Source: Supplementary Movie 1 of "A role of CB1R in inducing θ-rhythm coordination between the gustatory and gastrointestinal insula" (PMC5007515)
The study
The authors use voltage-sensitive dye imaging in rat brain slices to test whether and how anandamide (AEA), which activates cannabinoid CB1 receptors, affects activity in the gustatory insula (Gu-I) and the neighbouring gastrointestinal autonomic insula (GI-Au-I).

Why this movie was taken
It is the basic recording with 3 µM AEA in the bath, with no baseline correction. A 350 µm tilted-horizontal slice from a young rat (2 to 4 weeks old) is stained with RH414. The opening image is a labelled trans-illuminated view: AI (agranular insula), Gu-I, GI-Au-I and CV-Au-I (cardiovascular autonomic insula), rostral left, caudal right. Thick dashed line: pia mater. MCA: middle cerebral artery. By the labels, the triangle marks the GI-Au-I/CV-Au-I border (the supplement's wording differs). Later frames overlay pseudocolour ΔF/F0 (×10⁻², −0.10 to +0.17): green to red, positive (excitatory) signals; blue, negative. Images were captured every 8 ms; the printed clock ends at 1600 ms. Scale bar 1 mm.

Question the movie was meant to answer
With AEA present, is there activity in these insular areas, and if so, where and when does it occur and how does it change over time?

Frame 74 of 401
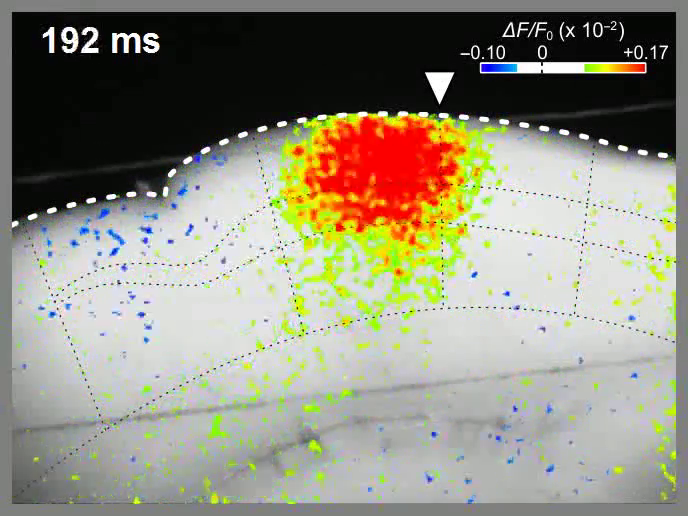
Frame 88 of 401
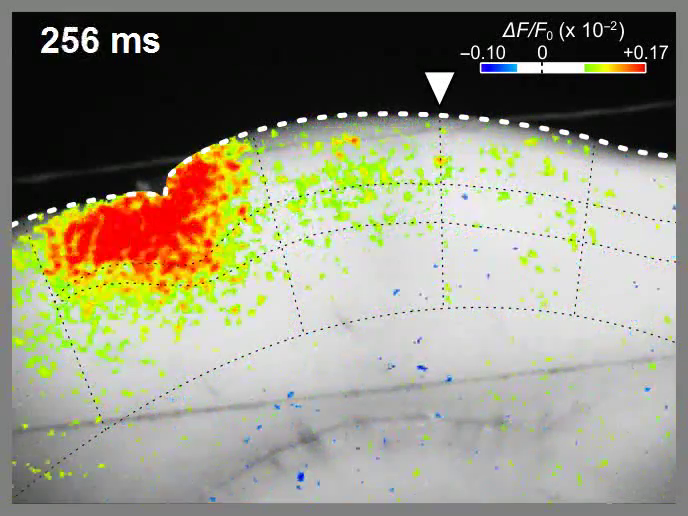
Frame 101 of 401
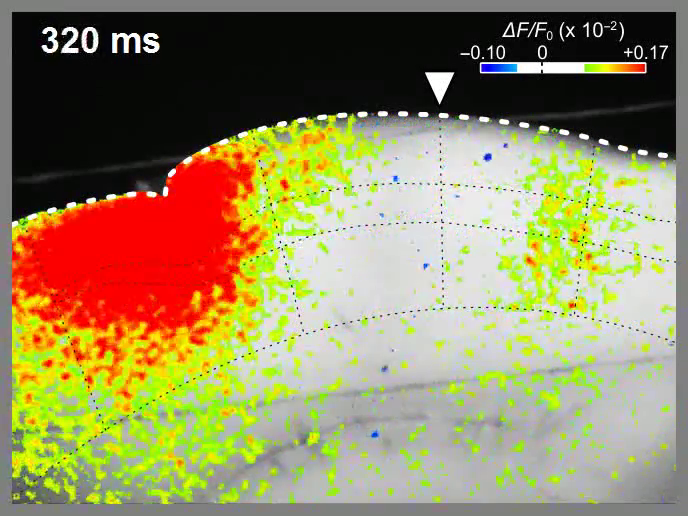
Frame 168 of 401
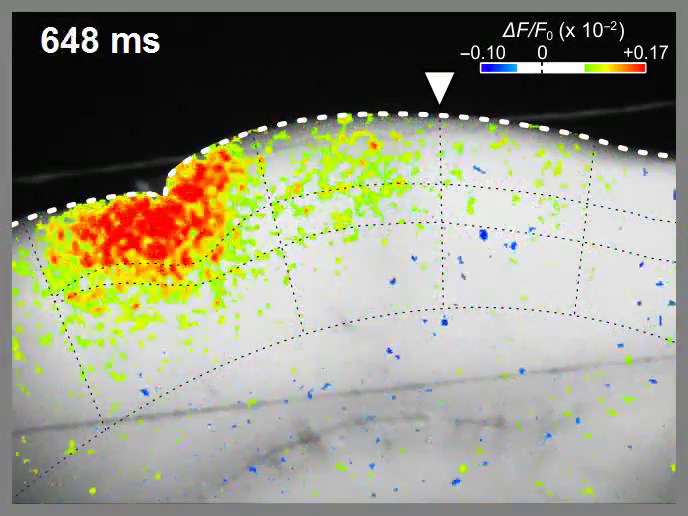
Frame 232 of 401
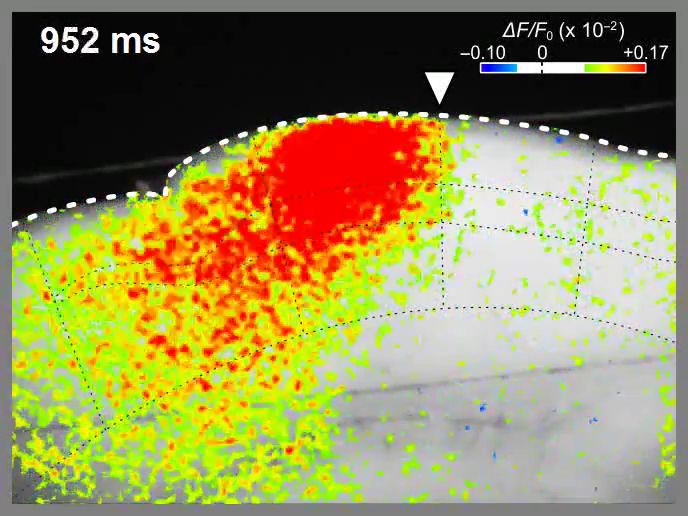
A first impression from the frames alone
A distant full-depth column fires with Gu-I across silent cortex. A weak, narrow column depolarises at 96, 296, 504, 704, 912, 1112, 1312, 1472 and 1520 ms, while Gu-I is at its plateau and the intervening caudal GI-Au-I and rostral CV-Au-I are mostly quiet. Excitation that skips tissue cannot be ordinary lateral spread. It implies a long-range or deep pathway, common drive, or a wave arriving from beyond the caudal field edge. The first part is visible; the pathway is inference.

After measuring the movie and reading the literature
A far patch pulses where authors report none
In one anandamide-treated rat brain slice, a narrow full-thickness strip of cortex about 2.7 mm from the taste area brightens almost in step with it on all eight cycles of the movie, in a region the paper says the rhythm does not enter.

What cannot be tested comes first. No movie shows this slice without drug, with CB1 blocked, or with Gu-I silenced, and no electrode sits in the strip. The cause is therefore open.

What is seen is firm but narrow. In one slice, a thin strip spanning all layers of caudal CV-Au-I, about 2.7 mm from the Gu-I focus, brightens on 8 of 8 cycles in Movie 1 and 8 of 8 in the separate CGP recording, Movie 3. Movie 2 shows it too but is Movie 1's recording with another baseline. The strip is an island: signal falls on both sides and a low-amplitude line with a phase jump separates it from GI-Au-I. It is nearly in phase with Gu-I and nearly opposite to GI-Au-I.

The first reader's interpretation is only partly supported. The gap is close to quiet in layer 5 but not in layers 1-3, where a faint tail of the previous GI-Au-I wave meets the strip. Superficial layers lead deep ones in 16 of 16 independent cycles, which does not favour a purely deep route. The half-rise comes 42-55 ms after superficial Gu-I in Movie 1, shorter in CGP. A wave from beyond the caudal edge does not fit, because the edge lights up later. With a fixed period, 'with Gu-I now' and 'late after the last GI-Au-I wave' cannot be told apart.

The sign is uncertain as well, since Movie 1 sets zero at each pixel's trough. With a CGP-referenced zero the strip dips below baseline when GI-Au-I peaks, and CGP cuts its swing by 54%. That suggested excitation sharpened by GABA-B inhibition. However, unclipped regions elsewhere also fell 10-39%, so much of the cut may be rundown or general. I hold the mixture at 35%. An optical ghost is unlikely but not formally excluded: the strip lies roughly opposite Gu-I, and my reflection test was inconclusive.

The paper prints the strip in Fig. 1c and faintly in Fig. 2b without comment. ROI6 sits near x=512, in the gap, and the line profile appears to end short. 'Did not invade CV-Au-I including ROI6' fits the ROI, not this slice's whole CV-Au-I. It may not generalise: a second slice shows only a small superficial patch, and the L5 profile of Fig. S2 shows no clear column. TRPV1 activation is said to drive the whole Au-I; that primary paper could not be opened.

Decisive tests: an ROI on the strip in all 16 slices, unclipped, before AEA and with AM251; the micro-cut slices read here; a patch recording.

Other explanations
1. Excitatory drive alone, long-range from Gu-I or shared. About 25%. For: near-zero phase; L5 gap nearly quiet. Against: half-rise 42-55 ms after superficial Gu-I; superficial-first in 16 of 16 independent cycles, which does not favour a purely deep route; amplitude covariation with Gu-I is not reproducible (Spearman 0.55 p 0.16; 0.81 p 0.015; Movie 3 -0.07 p 0.87; n=8 each).
2. Slow continuation of the previous GI-Au-I wave. About 22%. For: superficial phase wraps rostral to caudal; faint L1-3 bridge; caudal tail. Against: amplitude minimum and two bumps per cycle in the gap; no clear L5 bridge; peak time nearly flat (80-100 ms) over x 508-604; no significant covariation with prior GI-Au-I amplitude (p 0.15-0.67). Not excluded at a fixed period.
3. Surround inhibition only, displayed positive by trough-zeroing. About 8%. The trough-to-peak swing survives CGP in reduced form; GABA-A was not tested on the strip.
4. Optical artefact. About 8%. For: the strip is roughly point-opposite Gu-I, and amplitude correlates 0.35-0.52 with the point-reflected map. The second ghost test was inconclusive: the reflected GI-Au-I site oscillates at -88 to -102 degrees, not GI-Au-I's -148, but lies in active tissue. Against: an inverting ghost should reverse layer order, yet superficial leads in 16 of 16; a fifth of Gu-I is too large for glare (inference).
5. Wave from the caudal edge. About 2%: the edge lags.

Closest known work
Nearest opened: PMC5007515 (source). Same recording; its images show the column, its text denies invasion of CV-Au-I. Its Gu-I to GI-Au-I GABA-B inhibition is the nearest mechanism. Left as new: naming and timing the column, and showing ROI6 misses it.
PMC4717328 (opened by passages): review stating TRPV1 activation gives theta coordination of gustatory and autonomic insula. Its primary source, Saito et al. 2012 (PMC6621365), could not be opened: not in the open collection. By the source's account TRPV1 oscillation spans 'the whole area of the Au-I', and AEA is a TRPV1 agonist, so CV-Au-I oscillation is known in kind. A discrete column could already be in that unread paper.
PMC4906015 (opened by passages): dye imaging of insular input to perirhinal/entorhinal cortex; evoked, gradual rostrocaudal spread; no ongoing antiphase column in the passages read.
PMC10706255, PMC6378919, PMC10158940, PMC9267001: openings only.

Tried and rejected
Noise: rejected (16 of 16 cycles). Caudal-edge wave: rejected by lag. Three movies as three replicates: rejected by noise correlation. CGP effect as specific proof of GABA-B: weakened by the rundown check (10-39% falls elsewhere). Cycle-amplitude test of drive: inconclusive. Point-reflection ghost test: inconclusive; layer order argues against. Absolute latency: limited by clipping at 0.17 and the white band (-0.04 to +0.07). Literature search, titles and abstracts only, found no report of the column; that is weak evidence of absence.

